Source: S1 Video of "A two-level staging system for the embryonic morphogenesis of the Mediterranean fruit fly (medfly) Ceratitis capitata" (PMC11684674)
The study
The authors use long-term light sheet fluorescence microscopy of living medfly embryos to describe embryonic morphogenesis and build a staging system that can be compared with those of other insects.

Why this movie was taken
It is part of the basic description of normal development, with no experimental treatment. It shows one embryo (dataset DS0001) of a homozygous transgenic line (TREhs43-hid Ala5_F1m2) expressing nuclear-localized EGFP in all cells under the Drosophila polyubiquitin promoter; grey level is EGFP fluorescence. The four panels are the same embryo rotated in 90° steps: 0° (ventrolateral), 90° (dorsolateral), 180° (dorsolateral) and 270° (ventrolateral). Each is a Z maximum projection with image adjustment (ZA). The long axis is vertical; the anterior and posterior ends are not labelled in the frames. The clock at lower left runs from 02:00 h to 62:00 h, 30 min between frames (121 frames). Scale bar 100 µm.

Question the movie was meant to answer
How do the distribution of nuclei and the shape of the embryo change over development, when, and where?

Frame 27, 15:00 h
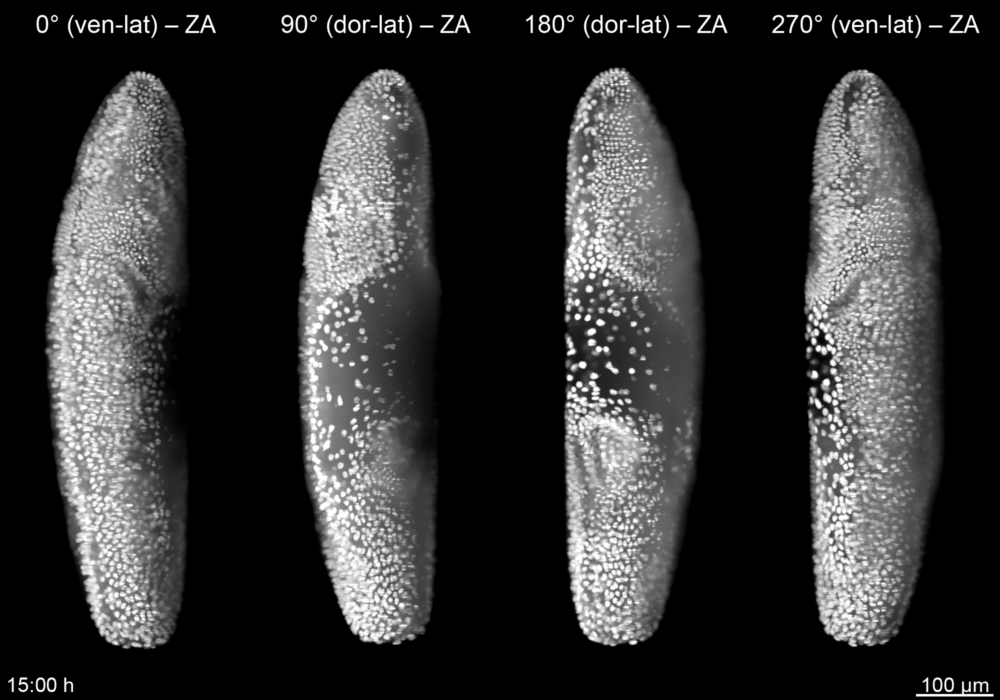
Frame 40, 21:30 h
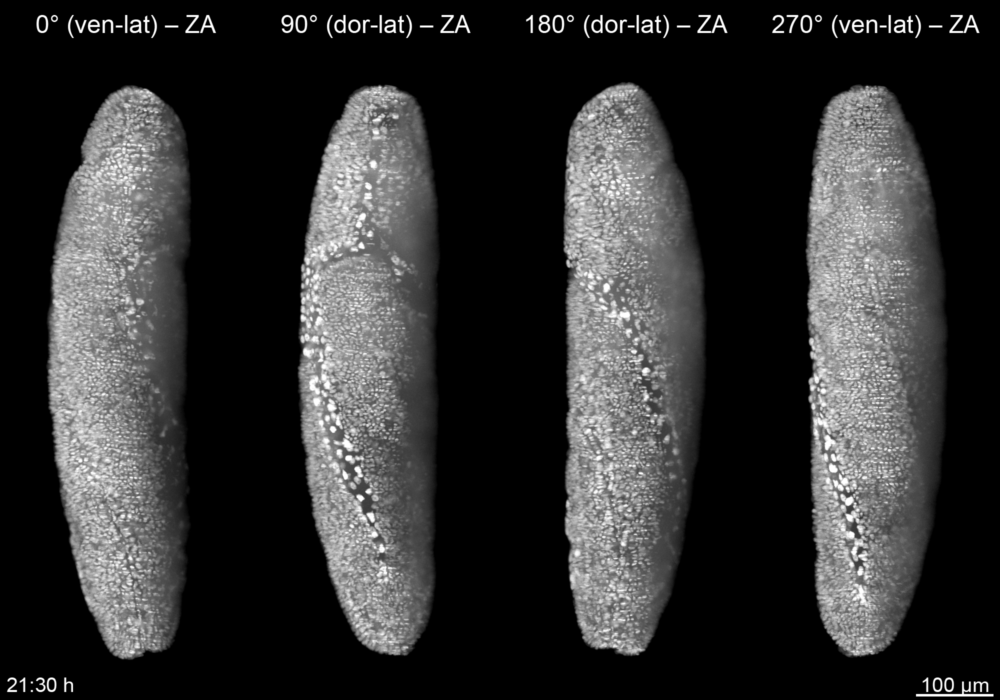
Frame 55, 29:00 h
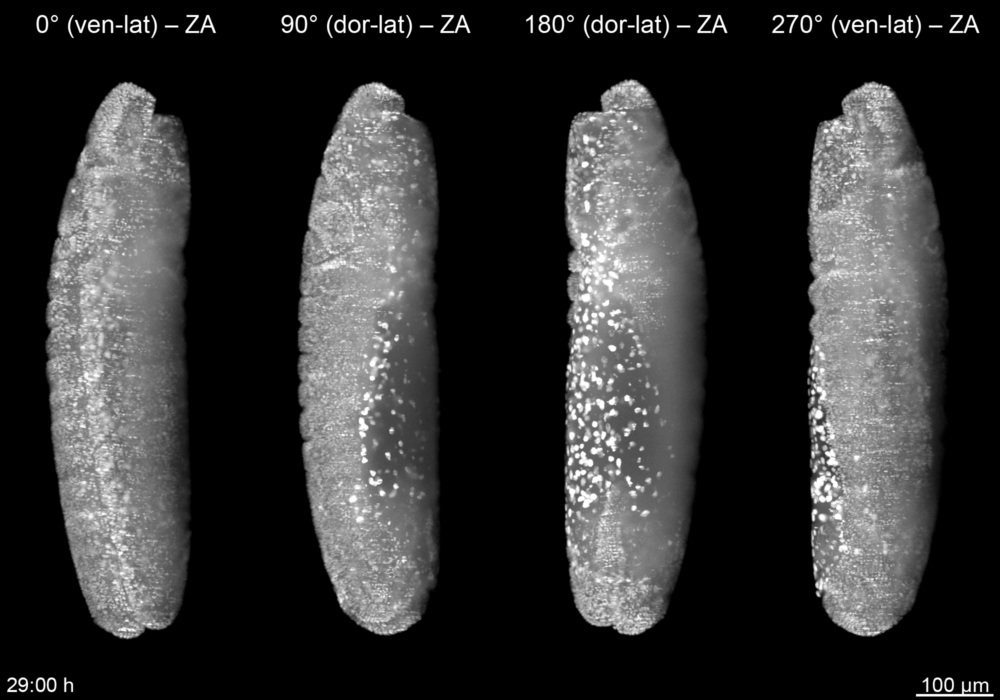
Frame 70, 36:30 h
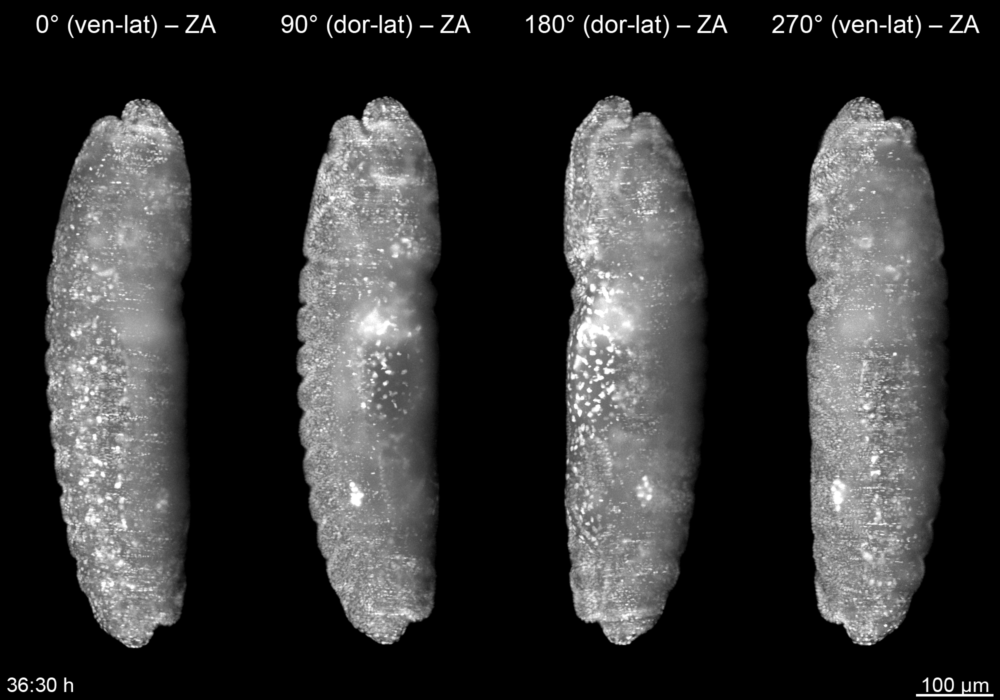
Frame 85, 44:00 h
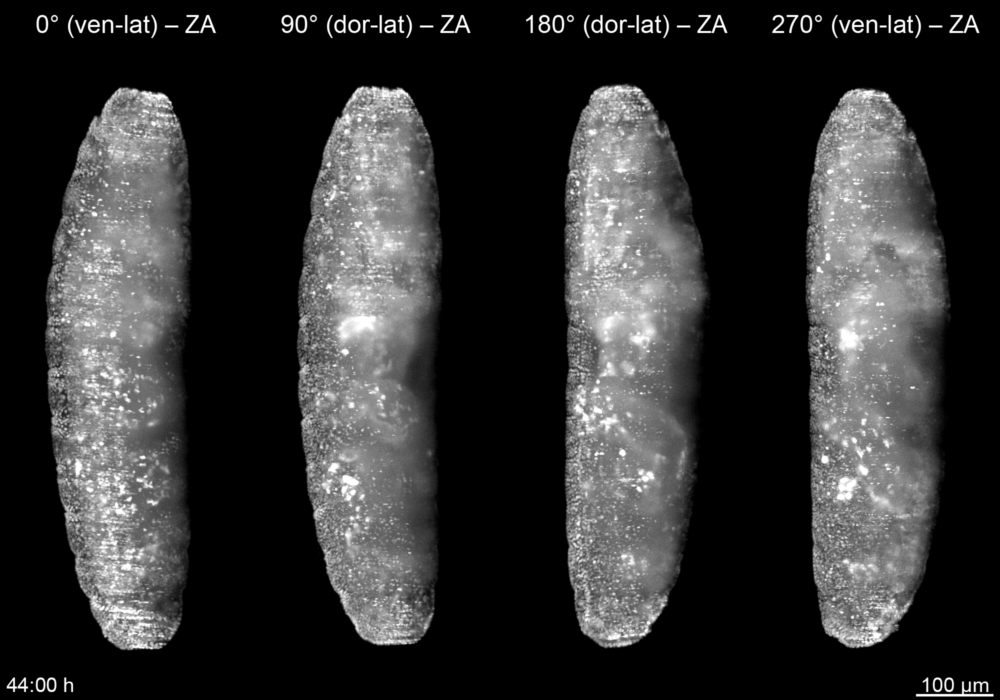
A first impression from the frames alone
The whole embryo appears to roll by a large fraction of a quarter turn during germ band retraction, long before muscle-driven rolling. Seen in frames: at 26:00-27:30 h the ventral midline is near the centre of the 0° view, and the retracting tail with its flanking amnioserosa is near the centre of the 180° view. At 29:00 h the dorsal head notch lies between the 90° and 180° sides. At 31:00 h the ventral midline is centred at 270°, the amnioserosa window is near the centre at 90°, and the head lobe is in profile at 0° and 180°. By about 36:00 h the dorsal side again lies between 90° and 180°. Head and trunk landmarks move together, while the curved outline of each view hardly changes, so the body probably turns inside a fixed shell. The notes treat this period only as retraction and realignment of a twist, and ascribe rolling only to muscle after 55:30 h. Established knowledge: long-axis rotation inside the egg occurs in some other insects, including lower Diptera. Inference: unequal left and right retraction forces, release of the earlier torsion, or yolk flow could turn the body without muscle. The angle is estimated by eye from landmarks, so it is approximate.

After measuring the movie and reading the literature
Medfly embryos rock inside their eggs before hatching
In both medfly embryos that could be checked, the whole body rolled back and forth about its long axis inside a stationary eggshell at the end of germ band retraction, by roughly 20-45 degrees in one and about 100 degrees in the other, a day before the paper's first regular muscle movement.

What cannot be tested here comes first: no movie perturbs a force, samples faster than 30 min or keeps the holder still, so the cause of the motion is open. The motion itself is seen in 2 of 2 embryos; three further embryos of the paper are not available.

During germ band retraction the folded-back abdomen slides to the posterior end and the amnioserosa opens over the dorsal yolk. The first reader saw the whole medfly body turn about its long axis at this time. The pixels support a turn, but it is a rocking motion.

I unwrapped the four views and tracked texture in five bands from head to tail. In DS0001 the body moved +10, -8, -14, +3, +16 and -7 degrees in the half-hours ending 30:00 to 32:30 h. In 4 of 8 steps at f55-62 all bands agree within 4 degrees. The whole excursion from 27:00 to 31:00 h is about 43 degrees by texture, with uneven posterior bands in part of it, and 20 against 45 degrees by texture and amnioserosa centroid over f54-59. In DS0002 the amnioserosa centre went from 203 to 314, back to 168, out to 243 and to rest near 200 degrees between 30:30 and 34:30 h. The egg's bow direction stayed within a few degrees in both, so the holder, egg or panel order did not produce it. From 34:30 to 43:00 h steps were at most 2 degrees in both embryos.

Some results narrow the claim. Coherent steps of 10 to 20 degrees also occur at 17:00-18:00 h, and steps of 5 to 8 degrees return from 43:30 h, before the paper's regular muscle movement at 56:00 h. The motion is thus largest around the end of retraction but not confined to it, and brief early twitches are not excluded. The pole withdrawal is greatest when the body is still, so simple loosening does not explain the timing. The embryos swung opposite ways around 31 h, against a programmed handed turn. Part of DS0001's earlier motion is untwisting. The holder's quarter turns might trigger rolling, though they continue in the still period and the axis is parallel to gravity.

My best reading, inferred, is that unequal tissue or yolk forces turn a weakly held embryo. The opened text, Figs 1, 5, 6, 7 and tables do not report the roll; S1 Fig and Figs 2-4 and 8 were not opened. The nearest paper opened, the data paper on the same embryos, does not mention it in the passages read. Ten searches found no match, but directed rotation in lower Diptera is known to me from memory. Sub-minute imaging of further embryos in a still holder would decide the cause.

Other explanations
1. Holder or whole-egg rotation, or swapped panels. Against: bow direction moves at most about 4 degrees per frame while the DS0002 body moves about 70-110. About 0.02.

2. Fixed midlines with only visible tissue changing. Against: head, trunk and amnioserosa shift together and return within an hour in 2 of 2 embryos. About 0.05 for f56-64. It is a real part of DS0001 f42-47.

3. Early sporadic muscle twitches. For: 30 min sampling cannot see twitches, and steps of 5-8 degrees do occur from 43:30 h, before regular muscle movement at 56:00 h. Against: 34:30-43:00 h is still. About 0.15.

4. Slip or triggering by the 90-degree holder steps. For: some DS0002 steps are near 90. Against: the holder steps all through the still period; the rotation axis is parallel to gravity; DS0001 steps are not near 90. Not testable without a recording with a still holder. About 0.25.

5. Programmed rotation of fixed handedness. Against: reversals in 2 of 2, and opposite swings around 31 h. For: shared sign at 24-27 h (about +18 and +59), f51-55 and f57-58. N = 2 is too few. About 0.05.

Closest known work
Nearest opened: PMC9200851 (passages by search terms), the data paper for these same embryos. Same: embryos, holder and stage times; it says drift correction was not necessary. Different: no roll inside the shell in the passages read. What is left as new is the measured reversible roll in 2 of 2 embryos.

PMC12505272 (passages): honeybee light-sheet study; rotation there means holder or image.
PMC9574642: amnioserosa review; no match for rotation, rolling, twist or vitelline.
PMC4460289 (passages): labelled Megaselia and Chironomus; injection methods, no rotation in passages.
PMC6231767, PMC5851697, PMC3828757: seen in search only, not opened; serosa spreading or dorsal closure.

From memory, not tested: directed long-axis rotation of embryos in the egg in lower Diptera, and late muscle-driven rolling in Drosophila. Rotation in the egg is therefore probably a known kind; repeated reversal before regular muscle movement was not found in ten searches.

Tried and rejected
First panorama correlation locked to 0 or 90 degrees at panel seams; replaced by per-view filtering. Correlation at DS0002 f59, f62 and f64 is ambiguous; those frames rest on the centroid and viewing. Centroid fails after about f64 in DS0001 and f71 in DS0002 as its concentration falls. "Confined to retraction" was dropped because of coherent steps at 17:00-18:00 h and from 43:30 h. Common handedness was dropped. The 40-degree figure for DS0001 was widened to about 20-45.

